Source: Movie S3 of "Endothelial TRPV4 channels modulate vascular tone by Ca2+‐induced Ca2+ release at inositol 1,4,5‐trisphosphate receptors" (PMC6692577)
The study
The authors open mesenteric arteries from male Sprague-Dawley rats, pin them flat with the endothelium exposed, load the endothelial cells with a calcium dye, and image many cells at once while perfusing drugs, to study calcium signals linked to TRPV4, a calcium-permeable channel in the plasma membrane.

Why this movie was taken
To follow one field of endothelial cells while the TRPV4 agonist GSK1016790A (GSK, 20 nM) is present and then while it is washed out. GSK is present from the start; a label in the frames marks the washout. Grey is basal fluorescence of the dye Cal-520; red, overlaid, is calcium activity, computed by subtracting successive frames, so it marks change rather than steady level. Single panel, widefield fluorescence. Acquired at 10 Hz; the printed clock runs from 0 to 739 s. The caption gives the scale bar as 20 µm, but other wide fields in the paper use 50 µm, so this is unsure.

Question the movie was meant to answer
What does calcium activity look like across the cells with GSK present, and does it differ in any way during washout?

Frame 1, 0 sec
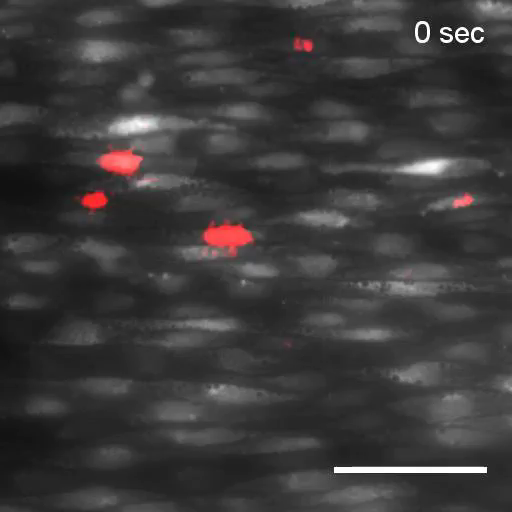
This is the living inner lining of a rat mesenteric artery: a single sheet of endothelial cells, elongated along what was the direction of blood flow. The brighter ovals are probably the thick nuclear region of each cell, where more Cal-520 lies in the light path, with thin cytoplasm tapering away on either side. Endothelial calcium normally rises through entry across the plasma membrane, including through TRPV4, and through release from the endoplasmic reticulum via IP3 receptors. In resistance arteries these rises drive nitric oxide production and potassium-channel opening, which relax the underlying muscle. GSK opens TRPV4 directly, so the experiment asks how the sheet signals under agonist and whether that changes when the agonist is removed.

With GSK already present, activity is sparse and unsynchronised. Calcium is changing across the central body of three cells, two of them near neighbours, and in smaller patches in a few others, while most of the sheet shows no change. The silent cells need not have low calcium, since a steady elevation would vanish in the subtraction. Likewise, the two brightest cells may hold more calcium or simply more dye. This field has no pre-drug frame, but in the companion Movie S1 another sheet showed almost nothing for the 50 s before GSK, so most of the signalling here is probably GSK-driven.

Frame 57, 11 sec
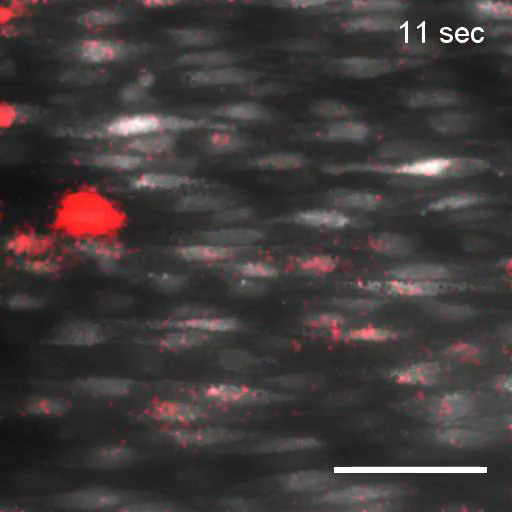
With GSK still present, the endothelial cells signal in turn rather than together, each with a burst of calcium change lasting a few seconds. The cells active at the start have gone quiet by 4 s, just as a cell on the opposite side of the field becomes active, fades and is silent by 7 s. A faint patch then appears near one end of a cell below the first group, and by 9 s that cell's central body is changing strongly, more so at 11 s. This suggests a local start that spread along the cell, probably TRPV4 entry or IP3-receptor release amplified by further store release, though the frames cannot separate these.

Weaker signals beside it could be calcium changes relayed from cell to cell, independent activity, or partly widefield glow. Two cells at the field's edge are also active now. Fine speckle has spread over many others, perhaps small calcium fluctuations, but subtraction noise in brighter cells would look similar.

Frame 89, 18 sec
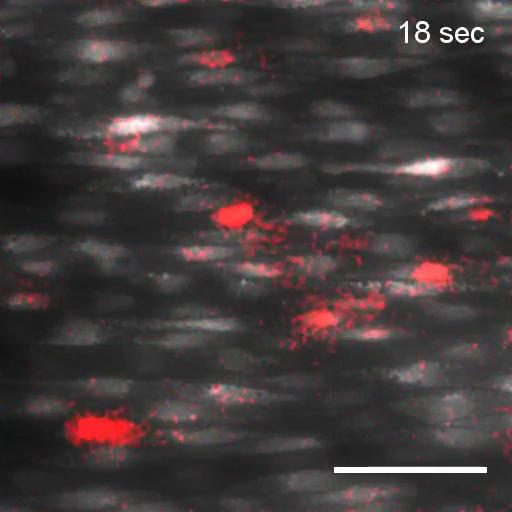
With GSK still present, calcium activity in the endothelium now looks at least partly passed between neighbours, although separate groups of cells remain out of step. In the large event seen at 11 s, activity shifts toward the opposite end of the cell by 12 s as adjoining cells become strongly active. The first cell is nearly silent at 14 s, while its neighbours and a cell further away are still changing. That delay argues against widefield glow as the main explanation and favours spread. In mesenteric artery endothelium, IP3-evoked waves pass between touching cells by renewed IP3 production in each, without needing gap junctions (PMC12243451), so the same may apply here. Neighbours responding independently to GSK remain possible.

Among lower cells, weak activity shifts from one to the next between 14 and 16 s, then a cell at the leading side responds strongly at 18 s, perhaps once store release amplifies the arriving signal. Across the sheet, another loose cluster has switched on since 16 s. Cells that go quiet have stopped changing; their calcium need not have returned to baseline.

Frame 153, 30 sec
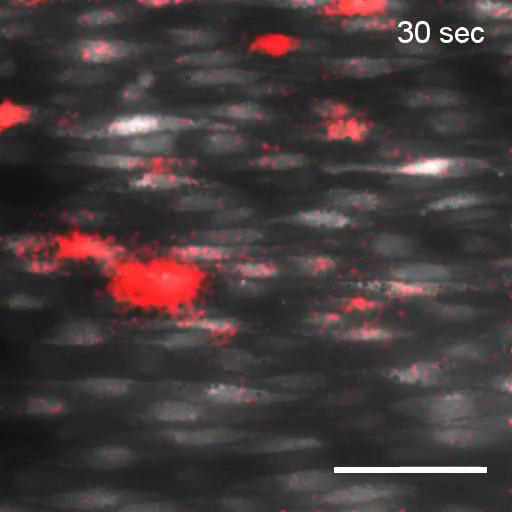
With GSK still present, activity surges at 19 s, and some endothelial cells now fire repeatedly. The lower cell strongly active at 18 s reaches its greatest extent at 19 s and is fading at its leading end by 21 s, while cells in several other rows respond in the same few seconds, still in separate groups rather than as one sheet-wide wave. Two nearby cells active at 18 s are quiet at 22 to 23 s, then active again by 26 s, roughly 8 s later. Such repetition suggests stores releasing calcium through IP3 receptors, then refilling and recovering, with TRPV4 entry probably supplying calcium. Intermittent entry through TRPV4 alone could also produce it.

Between those two bouts, a cell adjoining one of the repeaters rises from weak activity at 19 s to a strong event at 22 s, fading by 23 s. Activity across the sheet thins to two strong cells at 23 s, then returns by 30 s. In one group, a cell active at 26 to 28 s goes quiet as cells in adjacent rows respond strongly, so any spread also runs sideways between cells, though independent firing remains possible. The halo beyond the strongest cell's outline may be widefield glow.

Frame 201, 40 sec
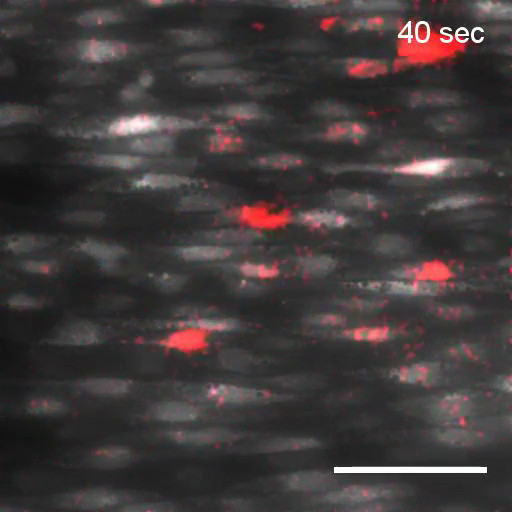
With GSK still present, calcium now travels through endothelial cells as slow waves. In one row near the vessel strip's edge, the active zone moves steadily along the cells' long axis from 30 s, weakens at 35 to 36 s, then is strong further along by 37 and 40 s. That is about 5 µm/s if the scale bar is 50 µm, which cell size favours, since a 20 µm bar would make the nuclear regions under 6 µm long. The weak stretch may be the front crossing thin cytoplasm or a cell border, although a separate cell firing late would look similar.

In another row a faint patch creeps the same way from 33 to 37 s, and strong activity appears ahead of it at 40 s. Yet a cell between these rows carries its activity the opposite way between 30 and 36 s, so the waves probably start at separate local sites.

A moving front suggests IP3 receptors relaying store release, with TRPV4 entry triggering or sustaining it: in mouse mesenteric arteries GSK gave only small local TRPV4 events when stores were emptied, but waves when stores were intact (PMC7139994). Summed activity swings widely as separate events come and go, peaking at 32 s, falling to about a third at 35 s, when the large event of 30 s is over, and rebounding at 37 s.

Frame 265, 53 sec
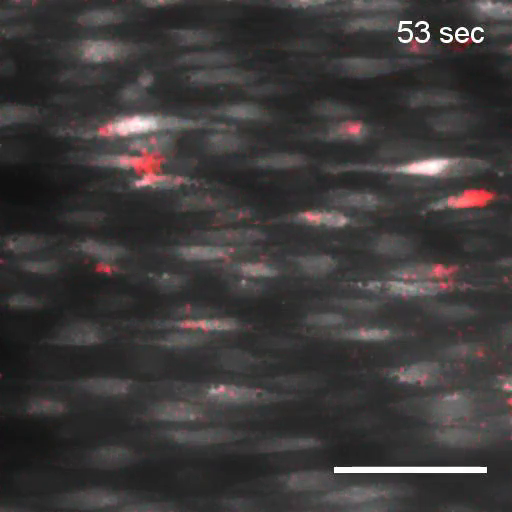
With GSK still present, weak local calcium activity in two adjacent cells grew into the largest event so far. The lower cell had flickered since 40 s; at 46 s a stronger patch appeared in its upper neighbour, and by 47 to 49 s both were changing strongly. At 50 s the upper cell's middle had stopped changing while both flanks remained active. By 53 s the pair was silent and neighbours to one side were active, as expected of a wave spreading outward. Probably a threshold was crossed, with TRPV4 entry sensitising IP3 receptors and each responding cell stimulating the next. Some of the 49 s spread beyond the cell outlines is probably widefield glow.

Elsewhere, a patch at 44 s became a strong event at 46 s, moved lengthwise by 49 s and nearly vanished by 50 s. A large event in a distant group appeared at 49 s and peaked around 50 s with little activity between, so no sheet-wide wave linked them. Two other cells fired again within seconds. By 53 s activity over the whole sheet had dropped about sixfold from its 49 s peak, a lull reached while GSK was still present.

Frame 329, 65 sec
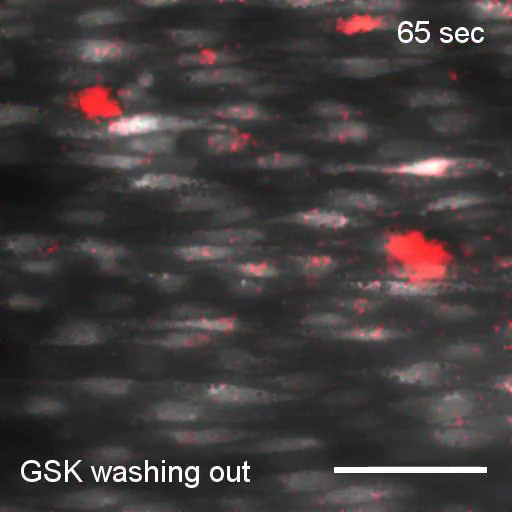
Washout has begun, its label appearing at 60 s, but the endothelium goes on signalling much as before. The lull that preceded the label began at 53 s, so it is not an effect of drug removal. A few seconds is probably too short to exchange the bath and free TRPV4 of a potent agonist; in the companion Movie S1, widespread waves took about two minutes to appear after GSK was added. Stores already loaded under GSK could also keep IP3 receptors firing.

One cell that rose from weak activity at 53 s to a strong event at 54 s was quiet from 58 to 63 s, then fired again at 65 s together with the cell above it. This second response is much larger, suggesting that recovered stores and a responsive neighbour can recruit a wider patch; some of its extent is probably widefield glow.

Near the sheet's edge, a spot at 58 s grows into a wave that moves lengthwise out to the edge by 64 s, at roughly 3 to 4 µm/s on a 50 µm scale bar, with only faint activity left behind it. At 65 s a stronger event starts close to where that wave began. Since the first wave had been moving away, this is probably renewed firing from the same region rather than relay onward.

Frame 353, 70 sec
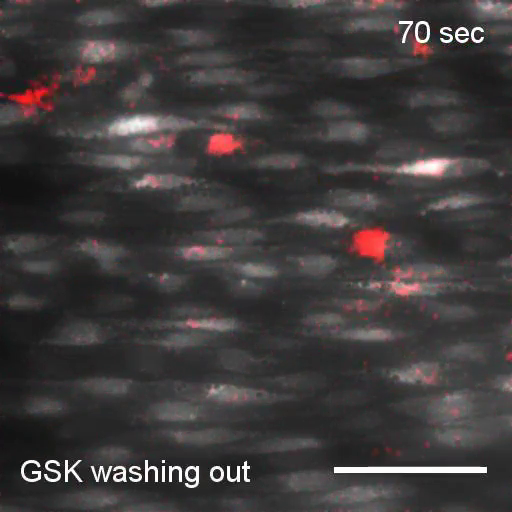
About 10 s into washout, the endothelium still produces large, spreading calcium events. The pair of cells that fired together at 65 s grows to its greatest extent by 67 to 68 s. At 68 s the lower cell weakens as the cell in the row beneath becomes active, and by 70 s strong activity remains only at one end of the upper cell. Calcium release therefore probably swept along that cell while its neighbour was recruited sideways, although some of the 67 to 68 s halo is widefield glow.

The other event that began at 65 s, far across the sheet, follows the same track as the wave of 58 to 64 s. It swells over a much larger area at 67 s, moves lengthwise and reaches the field's edge by 70 to 71 s, at about 4 to 5 µm/s on a 50 µm scale bar. A second wave down one path within seconds of the first suggests that the stores there had recovered and that the IP3-receptor relay is intact.

Other responses stay local: one cell builds from speckle at 65 s to a compact event that persists at 70 s, and another flashes at 68 s only. These perhaps fall short of the level needed to recruit neighbours. Fewer strong cells at 70 s reflects two events ending, not yet a clear effect of drug removal.

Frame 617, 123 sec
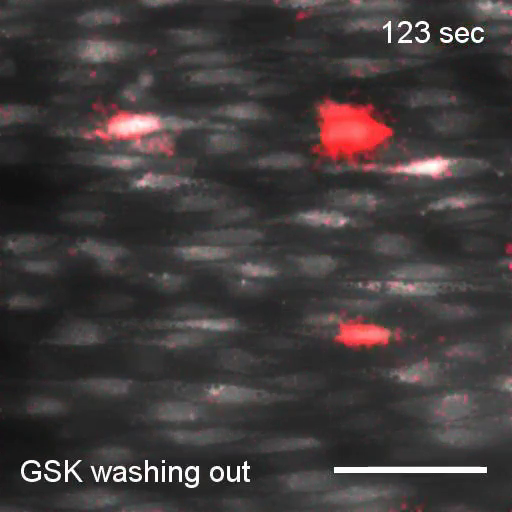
Over the first minute of washout, the endothelium still makes strong calcium events in bouts, and individual cells fire repeatedly. Activity is mostly scattered and weak to 79 s. A bout from 82 to 89 s then brings a large event in a lower cell, another at the field's edge and several smaller ones. The near-silence that follows, at 91 to 92 s, lasts only seconds, so it is not a lasting effect of removing GSK, although summed activity since the washout label averages about half that seen under GSK.

Two cells show the rhythm clearly. An upper cell fires at 76, 94 and 112 s and then takes part in the largest event, at 123 s; a lower cell fires at 98 to 102 s and again from 119 s. Intervals of about 10 to 20 s would allow stores to refill between IP3-receptor releases, probably with residual TRPV4 entry helping.

The 123 s event is a travelling wave. It starts in the neighbouring part of the same row at 117 s and moves lengthwise for some 35 µm at about 6 µm/s, on a 50 µm scale bar, probably crossing a cell border. Small sites also recur, one at 81, 88 and 105 s. Some of the largest event's spread is probably widefield glow.

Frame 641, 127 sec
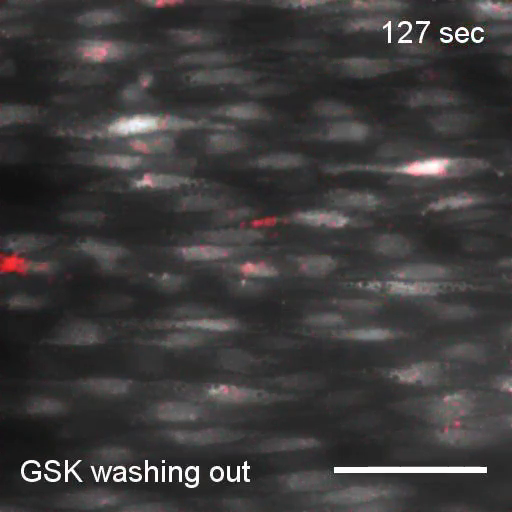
About 65 s into washout, the endothelium still starts, relays and ends calcium events in seconds, so the relay machinery remains competent. The largest event, across a whole cell at 123 s, is confined to one tapering end at 124 s and silent by 126 s, as expected when a wave front leaves a cell behind. Much of its 123 s extent was probably glow.

One of the two brightest cells has meanwhile built up its own event, spreading over its central body and into the cell beneath by 124 to 126 s and ending by 127 s. Its rise stands far above the flicker seen there at other times, so it is a real calcium transient rather than noise.

In the lower pair, activity draws back toward one end of the cell as the row above lights up at 124 s. By 126 s the first cell is quiet and the other still active, and by 127 s both are silent. This sequence fits relay to a neighbour, though independent firing is possible.

Near the sheet's edge, activity shifts lengthwise and into an adjoining row from 124 to 127 s, at about 5 µm/s on a 50 µm scale bar, like the waves under GSK. Activity at 127 s is smaller, with a new thin patch in a tapered cell region, probably a local release or entry site.

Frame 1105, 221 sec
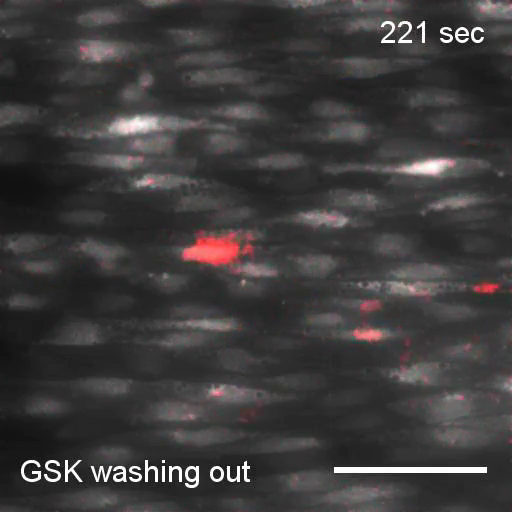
Between about 65 and 160 s into washout, the endothelium signals less often, but its events can still be as large as before. An upper cell near the edge responds at 140 s, and another grows from a small patch at 142 s to an event as extensive as that of 123 s by 145 s, ending by 148 s. A cluster at 170 to 175 s includes two large responses and activity at the field's edge. Between such bouts the sheet is nearly silent for several seconds at a time, most clearly around 151 s, 190 to 196 s and 210 s.

Several cells are repeat performers. The lower cell that fired around 122 s fires again at 140, 176 to 181 and 217 to 221 s, so its interval lengthens from about 20 to 40 s without any clear loss of size. The mid-sheet cell with the large event at 221 s had responded partially at 189 and 203 s. A different lower site fires at 214 s. Falling TRPV4 entry as GSK leaves could slow the climb back to IP3-receptor threshold, or slow store refilling, while the releasable store remains adequate. Gradual rundown could do the same. Patches beside the active cells at 221 s may be relay or independent firing.

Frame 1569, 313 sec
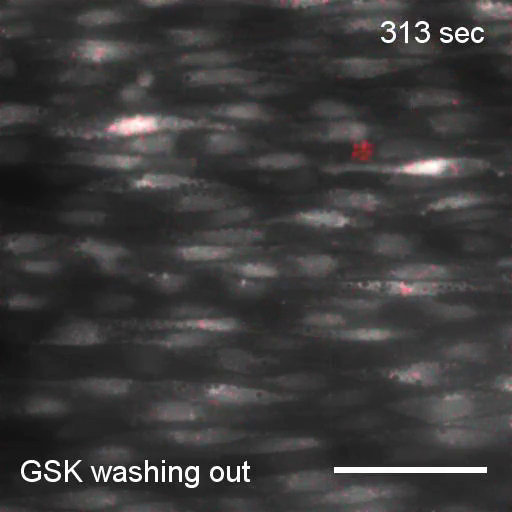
From about 160 to 250 s into washout, the endothelium alternates between longer silences and isolated but full-sized calcium events. The event of 221 s is over by 222 s, and the sheet is then nearly quiet until 238 s. The lower repeating cell fires once more from 240 to 246 s. Two large events follow: one near the field's edge at 247 s becomes hollow at 249 s, as an outward-moving front would, and a mid-sheet cell grows from a spot at 247 s to its whole body at 250 s and stops by 252 s. After another quiet spell, a lower cell goes from a patch at 282 s to a large event at 284 s, again gone within 2 s. No neighbour is clearly recruited afterward.

One of the two brightest cells carries a wave of its own: activity begins at one end at 277 s, crosses the central body by 281 s and leaves at the other end at 285 s, at roughly 2 to 3 µm/s on a 50 µm scale bar. Subtraction noise would not sweep along a cell in order, so this is a real calcium wave, slower than those under GSK.

Events are therefore rarer rather than abolished or shrunken. That fits less TRPV4 entry to bring IP3 receptors to threshold, although rundown could look similar.

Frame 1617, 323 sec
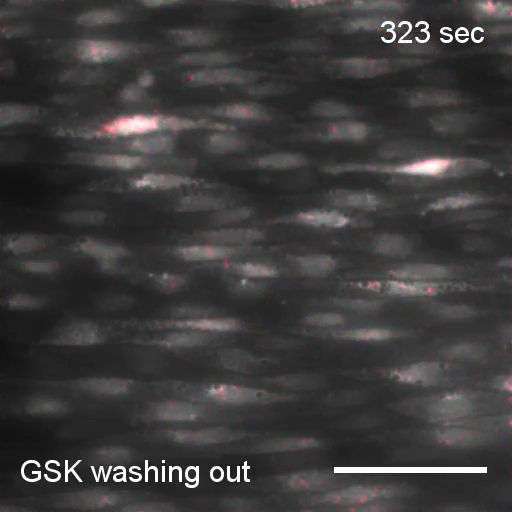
About 255 to 265 s into washout, the endothelium still makes a full-sized calcium event that begins and ends within about 4 s. The tapering end of one lower cell, the repeating cell of earlier bouts, shows nothing at 317 and 319 s but is strongly active at 320 s. By 322 s activity has shifted lengthwise toward the cell's central body, with weaker patches in the row above, and by 323 s all are silent. IP3 receptors therefore probably still relay store release with little GSK left, though sideways recruitment is less certain because some of the 320 s spread is glow.

Other sites stay small. A spot between cells at 317 s gives way to a patch in an adjacent lower cell at 320 s, and a spot in thin cytoplasm enlarges from 320 to 322 s before vanishing. These may be local releases or entries that fail to spread.

Both brightest cells flicker weakly throughout without an ordered sweep like that of 277 to 285 s, so here their changes are probably subtraction noise, which is larger where the dye is brighter.

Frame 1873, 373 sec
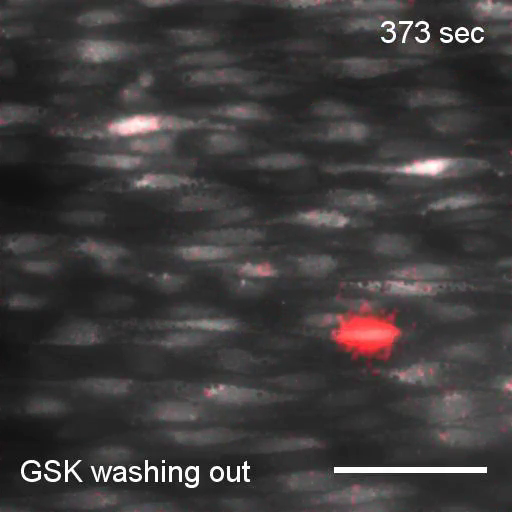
From about 265 to 315 s into washout, the endothelium is mostly quiet, yet one cell still produces a calcium event as intense as those seen under GSK. Until then only partial responses appear: a spot at one end of a cell at 331 to 333 s, a compact response in a cell close to one of the two brightest at 343 to 344 s, and brief patches near the field's edge at 359 s and in a lower row at 368 s. The lower repeating cell then responds across its whole central body at 373 s, rising from nothing at 372 s. This contrast suggests that losing TRPV4 entry makes events rarer more than weaker: once IP3 receptors reach threshold, release is regenerative and its size probably depends on store content. Other entry routes, such as store-operated channels, may keep the stores filled.

The same cell shows a faint patch near its tapering tip at 357 s but nothing at 365 s, so a link to the later event is uncertain. The halo reaching adjacent rows at 373 s is probably widefield glow, so recruitment of neighbours cannot be claimed. A weaker response in a cell some rows above looks separate.

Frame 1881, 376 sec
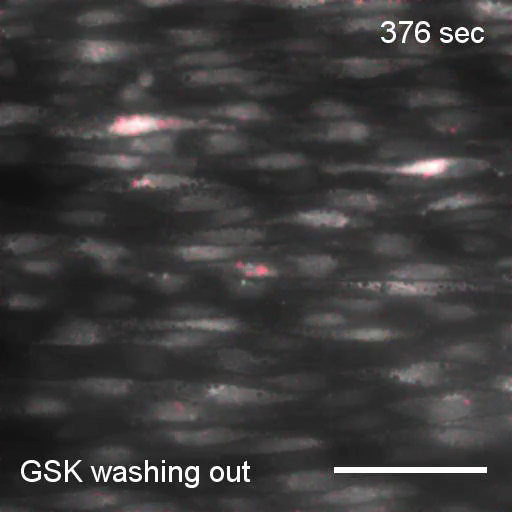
About 315 s into washout, the endothelium's large calcium event ends without recruiting a neighbour. The cell active across its central body at 373 s has stopped changing by 375 s, and the adjoining cells show no following wave at 375 or 376 s. This supports reading the 373 s halo as glow. Under GSK, events of this size were often followed within seconds by activity next door. Without TRPV4 entry to prime them, neighbours may now sit further below the IP3-receptor threshold, so that whatever signal reaches them is not amplified. One confined event cannot establish this, though, and some events under GSK may also have stayed local.

The weaker response some rows above behaves differently, persisting in part of its cell throughout and reaching a little toward the opposite end by 376 s. It is probably repeated release or entry at a local site that fails to become regenerative. A new small patch at one end of another cell at 376 s may be similar.

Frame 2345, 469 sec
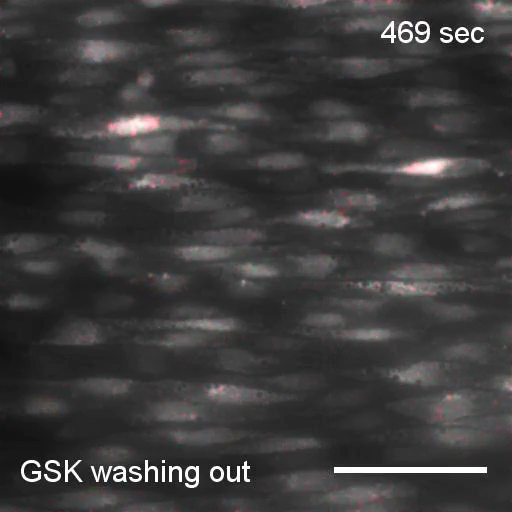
About 330 to 410 s into washout, the endothelium stays mostly quiet, with calcium activity confined to small, isolated and brief sites. Most of the compact responses last under 3 s: at 400 s in thin cytoplasm, at 404 s in a mid-sheet cell, at 408 s in an upper cell, at 453 s at the field's edge and at 462 s in a lower cell. Two return to the same place, the mid-sheet cell at 435 to 437 s and the edge cell, which had flickered at 436 s. No neighbour follows in the next seconds. Stores can therefore still release strongly at a few preferred sites, and the sparseness fits IP3 receptors rarely reaching threshold without TRPV4 entry, though rundown remains possible.

One of the two brightest cells fires in bouts at 390 to 393, 413 to 417 and 428 to 431 s, with a lower plateau around 444 s, while the other does not. In the 413 and 428 s bouts activity shifts from one end of the cell toward the other, as it did at 277 to 285 s. Noise or a field-wide shift would not pick one cell and move along it, so these are probably repeated weak calcium waves.

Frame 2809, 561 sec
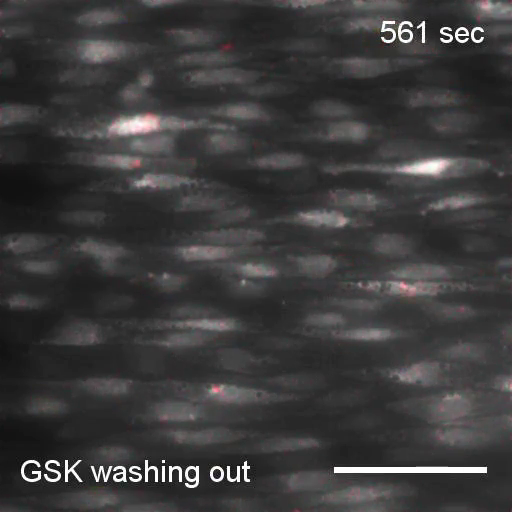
About 410 to 500 s into washout, the endothelium is quiet most of the time but is not limited to spots, because one full-sized calcium event occurs. A cell near the field's edge shows a small patch at 526 s, responds across its whole body at 527 s and is silent by 529 s. The same cell fired at 247 to 249 s, so it still held a releasable store after a long pause. A small patch nearby, already present at 526 s, is the only other activity, and no wave follows.

The rest is local: a compact response in an upper cell at 470 s, a patch in thin cytoplasm at 497 s, and parts of mid-sheet cells at 485, 518 and 555 s. One end of a lower cell flickers at 469, 515 and 561 s, which may be a persistent site of IP3-receptor release or calcium entry too weak to recruit its cell. The pattern fits TRPV4 entry rarely bringing IP3 receptors to threshold, though rundown remains possible.

One of the two brightest cells has further weak bouts at 501 to 507, 522 to 525 and 533 to 536 s while the other stays flat. That independence again favours calcium changes in that cell over movement or a field-wide shift.

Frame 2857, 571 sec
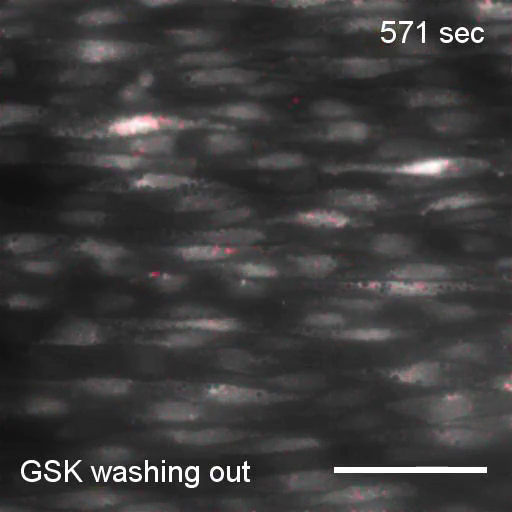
Around 500 to 510 s into washout, the endothelium still initiates calcium signals, but they stay subcellular and no cell responds as a whole. Seen every second or two, sites light up singly: the lower-cell end active at 561 s is quiet by 562 s, and the end of an upper cell is active at 567 s and nearly gone by 568 s. Such brevity suggests a few IP3 receptors or calcium-entry channels opening briefly.

One signal may travel. A compact patch in the thin cytoplasm beside a mid-sheet cell at 569 s is replaced by spots at that cell's near end at 571 s, a shift of about 10 µm, or 7 µm/s, on a 50 µm scale bar and slightly faster than the earlier waves. A spot had already appeared close to that end at 564 s, so two sites firing independently is equally plausible. If it is a wave, short-range relay survives, but has not yet become a whole-cell response, perhaps because little TRPV4 entry remains to support it.

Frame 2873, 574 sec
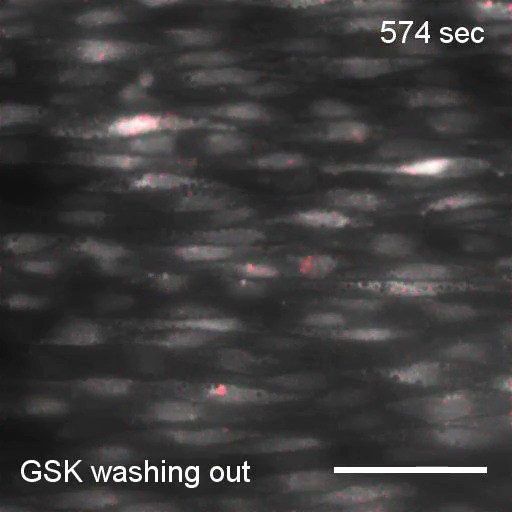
About 510 to 515 s into washout, an endothelial cell again turns a local calcium signal into a response across most of its central body, so the small sites seen just before were not all that the sheet could still do. A spot at one end of this mid-sheet cell at 571 s grows to a strong event by 572 s and is gone by 574 s. This sequence suggests that a small release or entry site carried nearby IP3 receptors past threshold, with enough calcium still stored to amplify it.

No adjoining cell follows visibly. Patches at 574 s lie in two cells further along and one well below. The nearer one had already begun at 572 s, so independent firing is at least as likely as relay. The possible wave noted at 571 s fades by 572 s without recruiting its cell. Starting sites therefore persist, but few become large events, consistent with reduced TRPV4 support or rundown.

